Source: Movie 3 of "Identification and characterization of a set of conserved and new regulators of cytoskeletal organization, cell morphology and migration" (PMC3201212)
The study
The authors take genes picked from a Drosophila cell-shape RNAi screen, knock down their human counterparts with siRNA pools in cultured human cells, and examine cell shape, cytoskeleton and migration.

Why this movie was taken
It is one of a set of scratch wound movies, one per selected gene plus a non-targeting control. PC3 human prostate carcinoma cells were transfected with a pool of four siRNAs against ARC (activity-regulated cytoskeleton-associated protein) in a 96-well plate. After 72 h the monolayer was scratched with a micropipette tip, washed and filmed. Single panel, phase contrast, 10x objective, no fluorescent marker; the cell-free gap is the scratch. One image every 30 min for 16 h (32 frames in the file). No scale bar or printed clock.

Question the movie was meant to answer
How do cells treated with ARC siRNA behave at the edges of a scratch wound over time?

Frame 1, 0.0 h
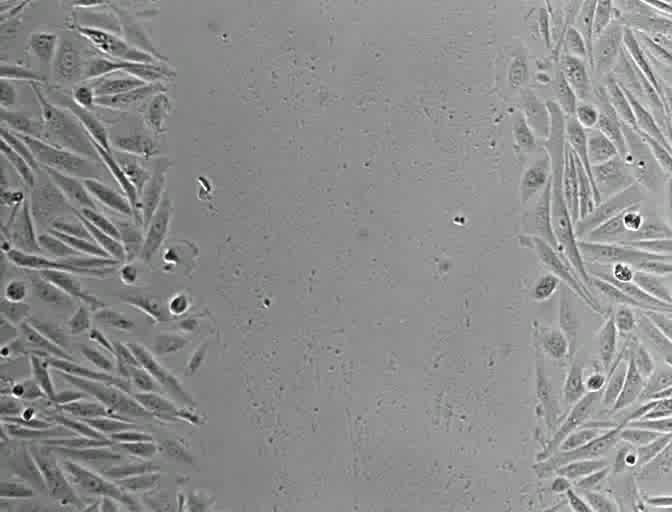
These are PC3 prostate carcinoma cells, given ARC siRNA 72 h earlier and now facing a fresh scratch that has split the monolayer into two margins. In migrating cells generally, loss of neighbours on one side favours Rac- and Arp2/3-driven actin protrusion there; integrin adhesions grip the substrate and myosin II pulls the rear forward. PC3 cells tend to have weak cadherin junctions, so they can advance as loosely linked individuals rather than as a tight sheet. ARC is best known in neurons, where it works with endocytic proteins and influences actin; its role here is uncertain. The experiment asks whether cells depleted of it can still polarise, protrude and close the gap, though one frame cannot show knockdown or speed.

At this starting point the gap holds no spread cells, only scattered remnants. Most cells are spindle-shaped and locally aligned, so they can still elongate and adhere. Many on one margin point tapered ends toward the gap, whereas several opposite lie along the edge, probably not yet reoriented. A few edge cells have thin, flat lamellae, perhaps early spreading. The rounded, refractile cells could be dividing, damaged by the scratch or dying; later frames may separate these.

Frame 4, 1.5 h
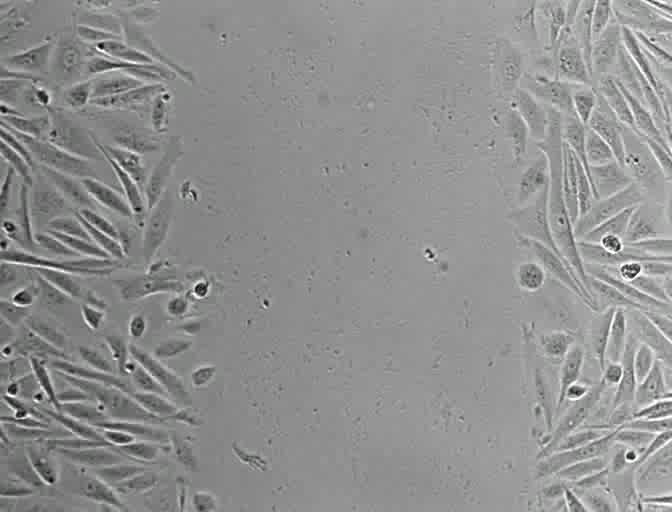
The margin cells are still mostly re-establishing adhesion and beginning to protrude; 1.5 h after the start, the gap is almost as wide as before. Near one end of the left margin, a spindle cell has pushed its tapered tip further into the gap, and a few cells on the right margin have widened thin lamellae toward it, probably through actin assembly backed by new integrin contacts. Long cells lying along both edges have barely turned, so polarity toward the gap is still patchy.

Some rounded cells noted earlier were alive. One at the left edge flattened by 1 h, another deeper in the right margin became angular and spread, and others lost much of their bright halo as they settled. Recovery from scratch damage or exit from mitosis could explain this. Two granular, refractile cells in the right sheet stayed round while shifting, more like dying or loosely attached cells. An isolated cell ahead of the left edge shortened into an oval, so spreading remains reversible. Any ARC effect needs the control for comparison.

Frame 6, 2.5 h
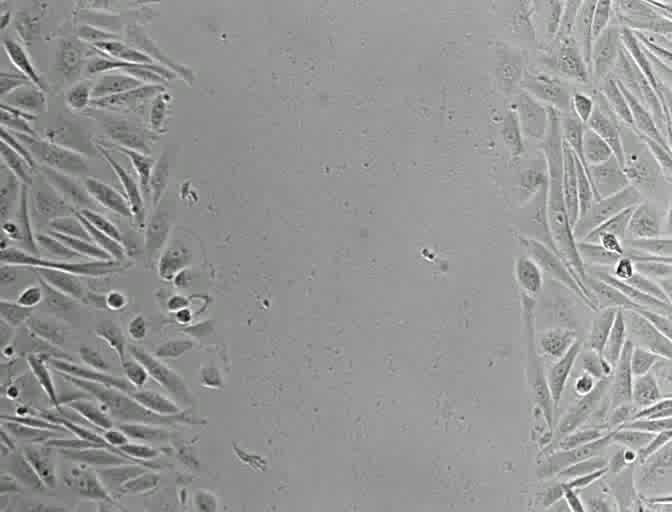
Some left-margin cells are now polarising toward the gap, each by collapsing or compacting first and then spreading a new front. One flat edge cell contracted into a dark, angular body by 2 h; by 2.5 h a cell at that spot, probably the same one, carries a broad, thin lamella facing open substrate. The isolated oval cell ahead of the edge has likewise regained a fan-like front with its body compact behind. Actomyosin contraction and adhesion release, then Rac/Arp2/3-driven protrusion, would fit this half-hour switching. ARC-siRNA-treated cells can therefore still build lamellae, though knockdown in these individuals is unknown.

Advance remains local: most spindle cells on both margins have barely moved, and the gap is nearly as wide. On the right, a round edge cell has become oval along the margin, not into the gap. Behind the left edge, an angular cell rounded into a bright sphere, perhaps entering mitosis or detaching; division would settle it. Of the two granular bodies, one has become angular since 2 h and now has a pointed end, but neither has spread a lamella.

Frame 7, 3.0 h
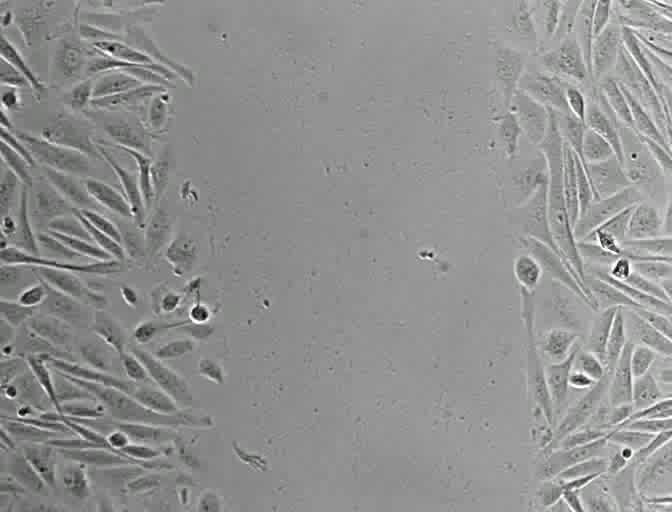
Protrusion and retraction are still trading places in individual cells, with little net advance. Near the middle of the left edge, a small refractile round cell shifts toward the gap while thin strands link it to two neighbouring bodies. These could be retraction fibres left as adhesions peel, or slender processes from the neighbours. The isolated leading cell has lost its fan and become a compact teardrop, so its polarised front lasted only briefly. Lower on this edge, a spindle tip extends slightly further into open substrate.

The bright sphere behind the left edge has become a single short spindle, slightly nearer the gap. No sister is visible, so transient rounding now looks likelier than division. In the right sheet, the angular granular body is drawn out to a point at each end but stays dark, shrunken and without a lamella; moving neighbours could be pulling on a dead or dying cell, so its shape is weak evidence for re-adhesion. The other stays compact. A refractile cell nearby has flattened to a lens, apparently re-adhering. Both margins otherwise hold position, so shape changes are outpacing directed migration.

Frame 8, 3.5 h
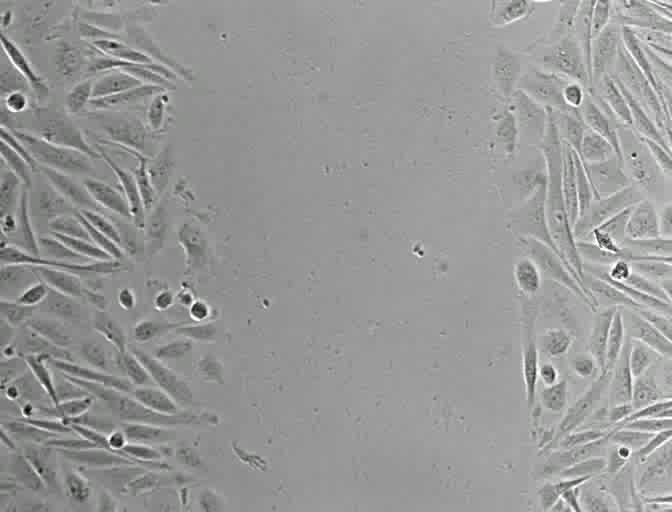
One left-margin cell is now making real progress: the flat cell that earlier rebuilt its lamella has moved its body toward the gap and along the edge, losing its ragged lower end while keeping a thin front over open substrate and trailing a tail. Front protrusion coupled to rear release, probably through myosin II and adhesion turnover, would explain this. The isolated leading cell has flattened again, while the lower-edge spindle tip has gained only slightly.

Other cells are rounding instead. In the mid-left cluster, the strands have largely disappeared and three compact bodies sit close together, favouring retraction of temporary attachments; whether all three are intact cells is unclear. Deeper in the left sheet, a dark cell has become a bright sphere, and in the right sheet a lens-shaped cell has rounded. Mitotic entry or detachment remains possible, with no daughters yet visible. A long right-edge cell has narrowed into a compact spindle still parallel to the margin. Overall, the gap remains almost unchanged.

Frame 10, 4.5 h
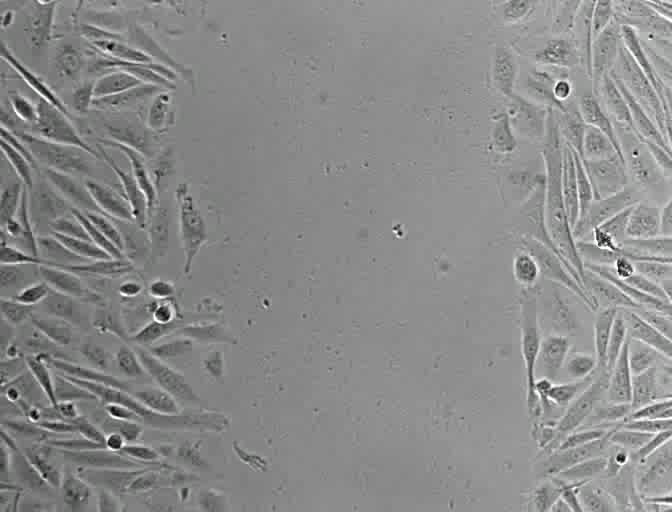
Cells on the left margin are now splitting into those that hold a front and those that lose it. The lower-edge spindle cell has kept its direction since 3 h, pushing a now broad, blunt tip slowly into the gap, and the forked process above it has also lengthened. Persistent actin assembly on stable adhesions probably sustains both. The flat cell I credited with real progress spread broadly at 4 h, then narrowed into a spindle along the margin with its upper end on a scratch remnant that had been lying just beyond it. Grip on that remnant, or on the substrate there, may have drawn the cell along the edge, so its gap-facing polarity did not last.

Rounded cells remain mobile or are re-spreading: the sphere in the mid-left cluster has moved back from the gap, while the deeper left sphere has become a single oval, again favouring transient rounding over division. The rounded right-sheet cell is no longer a sphere, and no daughters are visible. Near the lower right edge, a small round cell has become angular with short processes, apparently re-adhering. The right margin has barely advanced, so closure remains minimal; whether ARC loss contributes needs the control.

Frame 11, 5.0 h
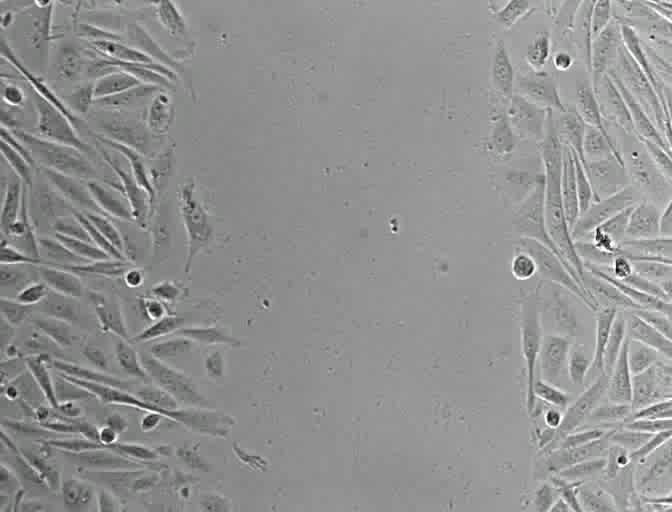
The lower left-edge leader is now combining a spread front with a tauter body: its broad lamella gains only slightly into the gap, while the part behind narrows and thickens into a dark cable. Actomyosin tension pulling against front adhesions could produce this. Above it, the forked process resolves into one tapering tip with little net gain, probably because one branch lost its adhesions. A lens-shaped cell behind the leader has moved farther, apparently gliding toward the gap.

In the mid-left cluster, the two neighbouring oval cells take opposite paths: one rounds into a sphere, while the other flattens and grows angular edges. Their pairing and similar size could suggest recent daughters, but no division was seen. At the right edge, a large cell is now rounder with a brighter rim, making mitosis possible; a bright sphere also appears lower down beside a short spindle, perhaps the angular cell I thought was re-adhering. Closure remains minimal.

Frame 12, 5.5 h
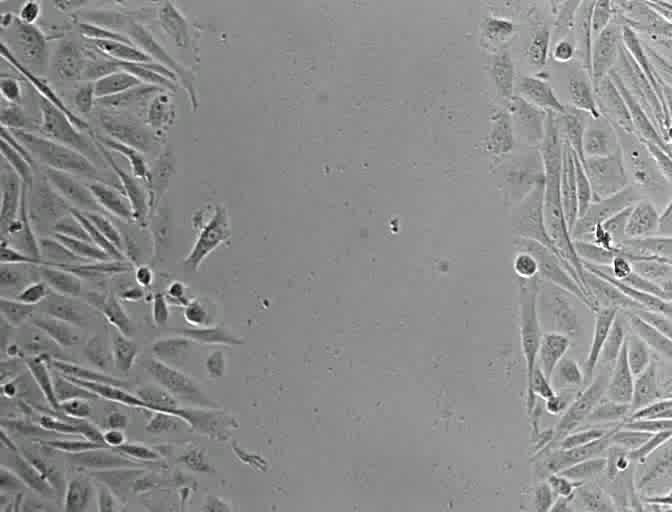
The flat left-edge cell has repolarised, weakening my 4.5 h view that it had lost its direction. Its long tail has been pulled in, its body has shifted into the gap, and it now carries a broad front with a short tapered rear; the scratch remnant it took up at 4.5 h moves with it and adds to the front's ragged look. Myosin-driven rear release coupled to new actin assembly would fit this, so its pauses look like part of an intermittent cycle.

The mid-left cluster has rearranged too much for certain tracking at this interval. A spindle at its base has gone, and several compact bodies now sit nearby, some joined by short strands, so contraction of existing cells or an unseen division could explain the new ones. Behind the lower leader, the lens-shaped cell has apparently flattened and re-spread, while the leader's lamella thins with little gain.

The round right-edge cell has stayed spherical for another half hour, still compatible with mitosis. Near the top, a right-edge cell has compacted slightly gapward. Overall closure remains small, under a tenth of the starting gap.

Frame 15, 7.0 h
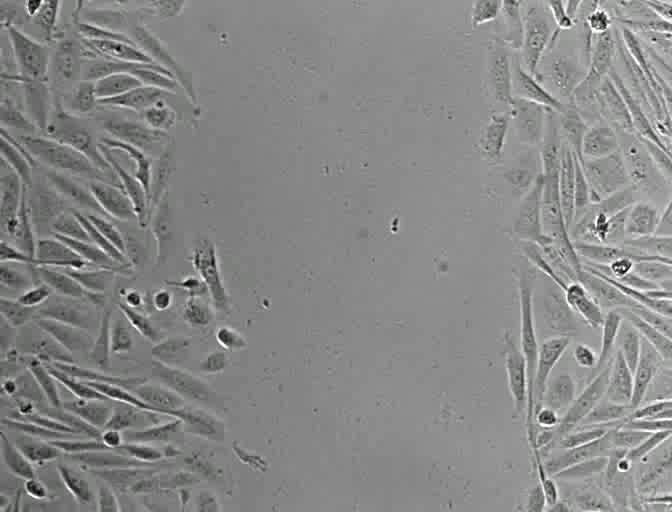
The tapered cell at the left edge has completed a migration step: it held its long process in the gap until 6.5 h, and by 7.0 h a compact, refractile body with a small gap-facing front sits near the old tip, apparently this cell. Abrupt rear adhesion release, with myosin II pulling the body onto anchored front contacts, would explain the speed.

The flat cell has again lost its gap-facing front. It compacted into an oval by 6.0 h, then elongated along the margin. The lower leader's lamella has drawn back slightly, and it now looks possibly like a separate cell touching the dark cable.

The round right-edge cell spread from 6.0 h and travelled into its own sheet, with a long process behind it that may be its tail or a neighbouring spindle. With no clear sister, mitosis now looks less likely. It can translocate, but away from the gap. Lower on this edge, another cell goes the opposite way: a compact, refractile body, probably the angular cell behind the long margin spindle at 5.5 h, lies across that spindle at 6.0 h, flattens over it by 6.5 h and spreads as a spindle on its gap side by 7.0 h. PC3 cells are known to pass one another without stable contacts [PMC3554680], and this crossing fits that. Individual motility without shared direction has narrowed the gap by less than a tenth.

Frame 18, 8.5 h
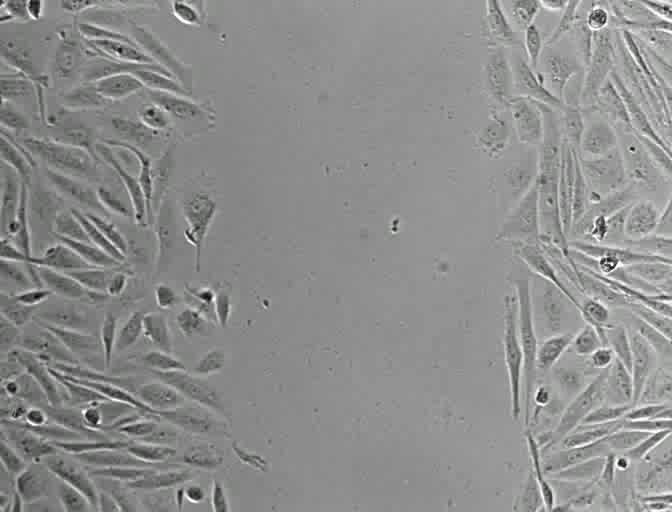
The edge cells keep rebuilding fronts, but many point along the margin. By 7.5 h the flat left-edge cell has pulled itself into a compact body with a new broad front, and it now trails a thin tail; contraction and slow rear release fit this, but its axis still runs parallel to the gap. The refractile cell that completed a step at 7.0 h spread by 7.5 h, became a spindle by 8.0 h, then slid along the edge with no further gapward gain.

Higher on the left edge, a compact cell beside a granular one flattens from 7.5 h and holds a thin, ruffled lamella over open substrate, while the long taper above it has shortened. Two mid-left spheres have re-spread. Behind the edge, a sphere is briefly joined by smaller, unequal bodies, so division is not established.

On the right, the gapward spindle lengthens along the margin and a flat cell widens a lamella slightly. The gap is only about a tenth narrower than at the start, so misdirected, short-lived polarity seems a more likely limit than an inability to protrude.

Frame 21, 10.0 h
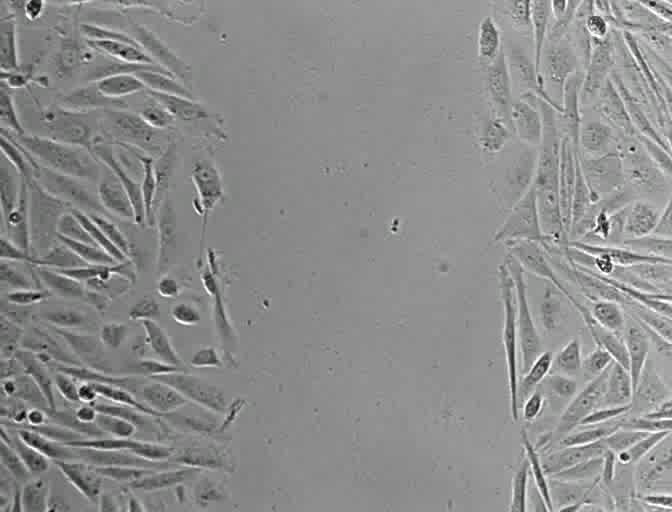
The margin cells are elongating along the wound more than crossing it, which strengthens the case for misdirected polarity. The flat left-edge cell narrows by 9.0 h, then re-spreads and carries its body further along the edge, while its tail stretches into a long filament. Its front pulls ahead faster than the rear adhesions release, perhaps through limited local myosin contraction or adhesion turnover. Below it, an edge spindle lengthens and widens its far end, with a refractile neighbour lodged against its other end. The long right-margin spindle also extends, parallel to the gap.

Gapward gains are small: a compact cell now sits just ahead of the upper right edge. The lower left leader has taken up a scratch remnant that had lain motionless in the gap since 1.5 h. Between 9.0 and 9.5 h the remnant swings round and is drawn back to the cell's tip, so the front probably adheres to what it touches and pulls rearward on it, the traction needed for migration.

Behind the left edge, two compact bodies sit side by side at 10.0 h, but they are not sisters: the former sphere persists as an oval, and the other is a neighbouring spindle that seems to have collapsed by 9.5 h into a ragged, blebbed ball and moved down beside it. The gap has lost about one seventh of its starting width.

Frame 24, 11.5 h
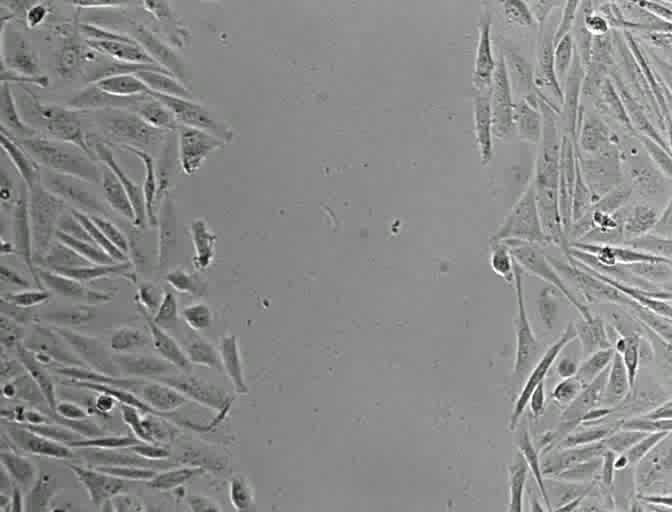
The margin cells are now releasing stretched attachments, but the recoil carries few of them across the gap. The flat left-edge cell draws back against its own sheet by 11.0 h, still trailing its filament; by 11.5 h the filament is gone and the body is a broad wedge with a new gap-facing point. Its rear adhesions do eventually let go, so release is slow rather than blocked. Below it, the edge spindle and its refractile neighbour part: one slides along the margin, the other compacts into a ragged body.

On the right, the long margin spindle persists until 11.0 h, then is replaced within half an hour by a refractile round cell at its upper end, probably the same cell. Sudden adhesion loss with actomyosin recoil, or mitotic rounding, could explain this. Above it, two compact cells elongate end to end along the edge.

A flat cell at the lower left takes a clear gapward step and compacts just ahead of the edge. Otherwise the gap barely narrows.

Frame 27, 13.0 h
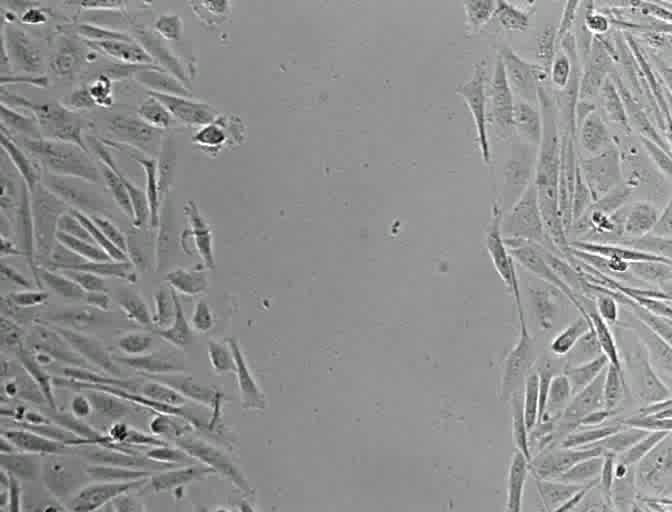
Margin cells are again cycling through collapse and re-spreading, while deeper in the left sheet one cell apparently dies. A flat, lens-shaped cell, intact and adherent at 12.0 h, collapses within half an hour into a cluster of dark, bright-edged blebs and has not re-spread by 13.0 h. Such abrupt shrinkage with blebbing fits apoptosis better than migratory rounding.

The round right-edge cell is oval by 12.0 h and a long spindle along the margin by 13.0 h, with no sister seen, so adhesion loss and recoil now look likelier than mitosis. Above it, one of the end-to-end cells rounds and re-spreads, while the other keeps a tapered tail and opens a broad front slightly gapward, probably through renewed actin assembly.

On the left, the flat edge wedge apparently compacts by 12.0 h, and a ruffled veil then persists gapward of the dark body. The spindle lower down widens its leading end, mainly along the edge.

Nearer the lower edge, a ragged cell rounds at 12.0 h and flattens again. Two spheres behind it briefly resemble daughters, but one probably came from an adjacent oval cell, and the other, the blebbed ball seen since 9.5 h, becomes a lobed cluster; apoptosis is possible there too.

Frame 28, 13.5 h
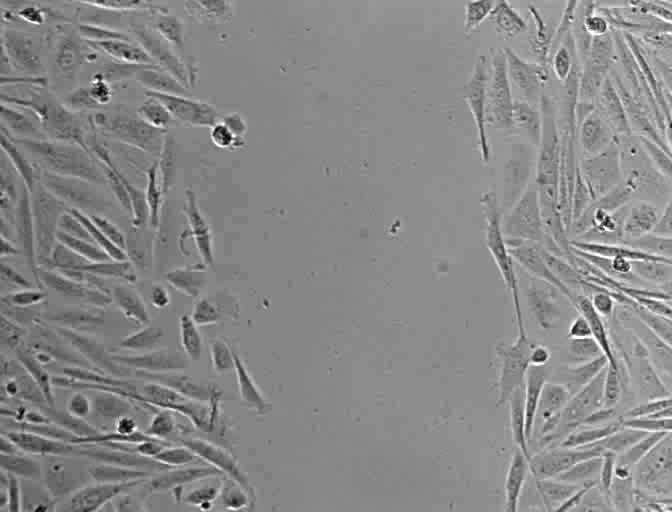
The margin cells are still trading shapes within half an hour, and one left-edge cell has built a new front facing the gap. In the middle of that edge, a teardrop cell now spreads a broad, very thin lamella over open substrate while its body barely moves, as expected if actin assembly precedes traction. Just behind it, a triangular cell has apparently compacted and stepped toward the edge, a neighbour has probably rounded into a sphere, and an oval cell has flattened.

Higher up, the ruffled veil has collapsed: a bright, dark-centred sphere now touches a smaller, paler round body. Their unequal look favours rounding with blebbing, or death, over division, though a second cell is possible. The two lobed bodies deeper in the sheet have not re-spread, supporting apoptosis.

On the right, an edge cell widens a ragged lamella gapward beside a newly visible small sphere of unclear origin. The long spindle still lies along the margin. Closure remains slow: the gap has lost a little under a fifth of its starting width.

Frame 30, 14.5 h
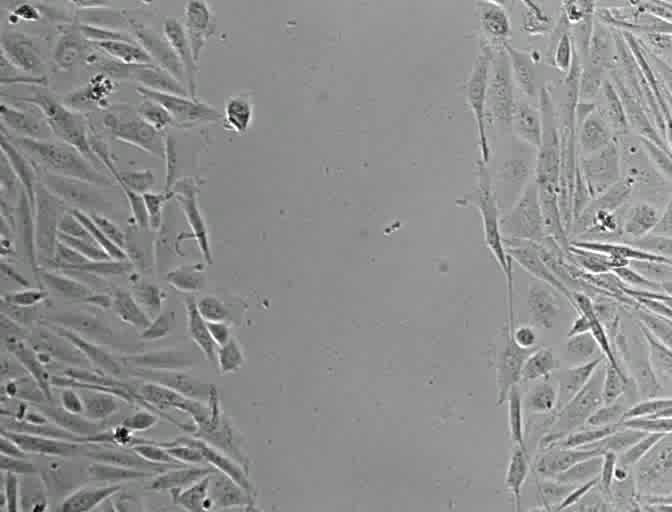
The left-margin cells have lost their newest front: the teardrop cell draws in most of its thin lamella by 14.0 h, before its body could advance. Below it, the tapered cell stretches thinner by 14.0 h, then apparently recoils within half an hour, leaving four compact cells pressed together at the edge. Weak front adhesions pulled back by actomyosin tension would explain this, with new contacts perhaps making neighbours the preferred anchor.

The sphere just behind re-spreads, again fitting transient rounding. Higher up, the sphere and its paler companion become one folded, ragged body, favouring a blebbing or re-adhering cell over division. Deeper in the sheet, the cell that blebbed at 12.5 h breaks into scattered granules, strengthening the case for apoptosis, while the lower lobed body stays compact.

On the right edge, the small sphere probably flattens as an adjacent compact cell rounds, so the two swap states. The ragged lamella beside them narrows. The gap is about a fifth narrower than at the start.

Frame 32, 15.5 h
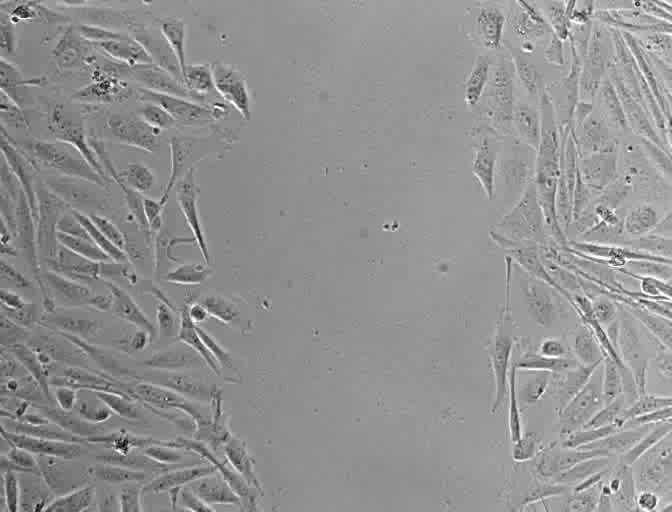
The margin cells are still breaking attachments and re-spreading in the last frame, yet the wound remains open. On the right, the end-to-end chain comes apart. One cell contracts up along the edge by 15.0 h and re-spreads as a wedge, while the cell above it keeps its long tail until then and is a compact oval by 15.5 h. Rear adhesion release with myosin-driven recoil would fit both, but the pull runs along the margin.

The folded left-edge body has flattened into an angular cell, supporting re-adhesion over death. A neighbour has apparently slid along the edge to meet it, and a cell below opens a broad, thin lamella gapward. In the four-cell group, two cells become parallel spindles, the upper oval spreads slightly gapward, and a small sphere appears between them, probably one member rounding. Deeper in the sheet, the fragmented cell disperses further.

Protrusion, contraction and release therefore persist for 15.5 h, but have closed only about a fifth of the gap, probably because polarity is short-lived and poorly aligned. Only the non-targeting control could tie this to ARC loss.

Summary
The PC3 margin cells, treated with ARC siRNA, moved by loosely coupled cycles of protrusion, contraction, rear release and re-spreading, and left the wound open. Actin assembly, integrin adhesion and myosin II probably drive these cycles, but phase contrast shows only shape and position.

At 0 h spindle cells bordered a gap without spread cells. By 3.5 h some left-margin cells had thin lamellae, while others had rounded. At 7.0 h one refractile left-edge cell had stepped into the gap and a right-margin cell had crossed the long edge spindle toward it, as another travelled back into its own sheet. From 8.5 to 11.5 h many margin cells lengthened along the wound, then some recoiled as attachments released. Fronts were still forming and collapsing at 15.5 h.

Both margins advanced slowly: the gap was 7–9% narrower at 7.0 h, about 14% at 10.0 h and about a fifth at 15.5 h. Many rounded cells re-spread and no division was confirmed. One flat cell deep in the left sheet collapsed into blebs between 12.0 and 12.5 h and then fragmented, probably by apoptosis; a second blebbed body nearby may be another.

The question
Edge cells given ARC siRNA remain motile and build lamellae, but they advance slowly and unevenly, without closing the wound in 15.5 h. Protrusions are often short-lived, and many cells elongate or slide along the margin. The 0 and 15.5 h frames show partial closure; 7.0 and 11.5 h show gapward steps beside misaligned cells.

The movie answers the descriptive question clearly. In the study's control siRNA movie, a gap of similar starting width narrowed by about 60% over the same time, and many single cells left the margin and crossed open substrate, which almost none do here. So closure here is slower than in the control. The ZRANB1 movie also lagged, narrowing by about a third, so slower closure than control would stand even if the two files were swapped. Whether ARC loss is the cause is still only partly answered: this is one field per condition, knockdown is not shown, and local density, scratch geometry or siRNA toxicity could contribute.

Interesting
1. Right-margin cells become aligned with the wound, clearly at 7.0 and 11.5 h. On a scale from −1 (across the wound) to +1 (along it), edge-cell alignment rose from about 0.3 in the first 1.5 h to 0.7 around 11 h, while cells deeper in that sheet stayed near 0.1; the left edge went from about −0.1 to 0.3. The control's right edge stayed near 0.1 and its left edge did not rise. The alignment therefore develops at the edge rather than being inherited from the sheet. I am confident of it, less so of the cause; weak gap-facing polarity is one possibility. Tracking cell axes and Golgi position in replicate wells, with ARC rescue, would test this.

2. Many rounded cells re-spread without a visible sister. Weak adhesion or contractile collapse may be interrupting migration, but control cells also round often, so rounding alone cannot explain the slow closure. I am fairly confident of reversibility, though half-hour gaps could hide divisions. Imaging every 2–5 min with histone and paxillin reporters would separate mitosis from detachment, and mild ROCK inhibition would test contractility.

3. Some cells keep long tails, such as the left-edge filament lost by 11.5 h and the thin right-edge tail at 15.5 h. Slow adhesion turnover, possibly through altered integrin endocytosis, could cause this; in neurons ARC acts with endocytic proteins [PMC6168463]. Control cells also trail long processes late in their movie, so the tails are clear but an ARC link is speculative. Integrin uptake and adhesion lifetime assays with individual siRNAs and siRNA-resistant ARC rescue would test it.

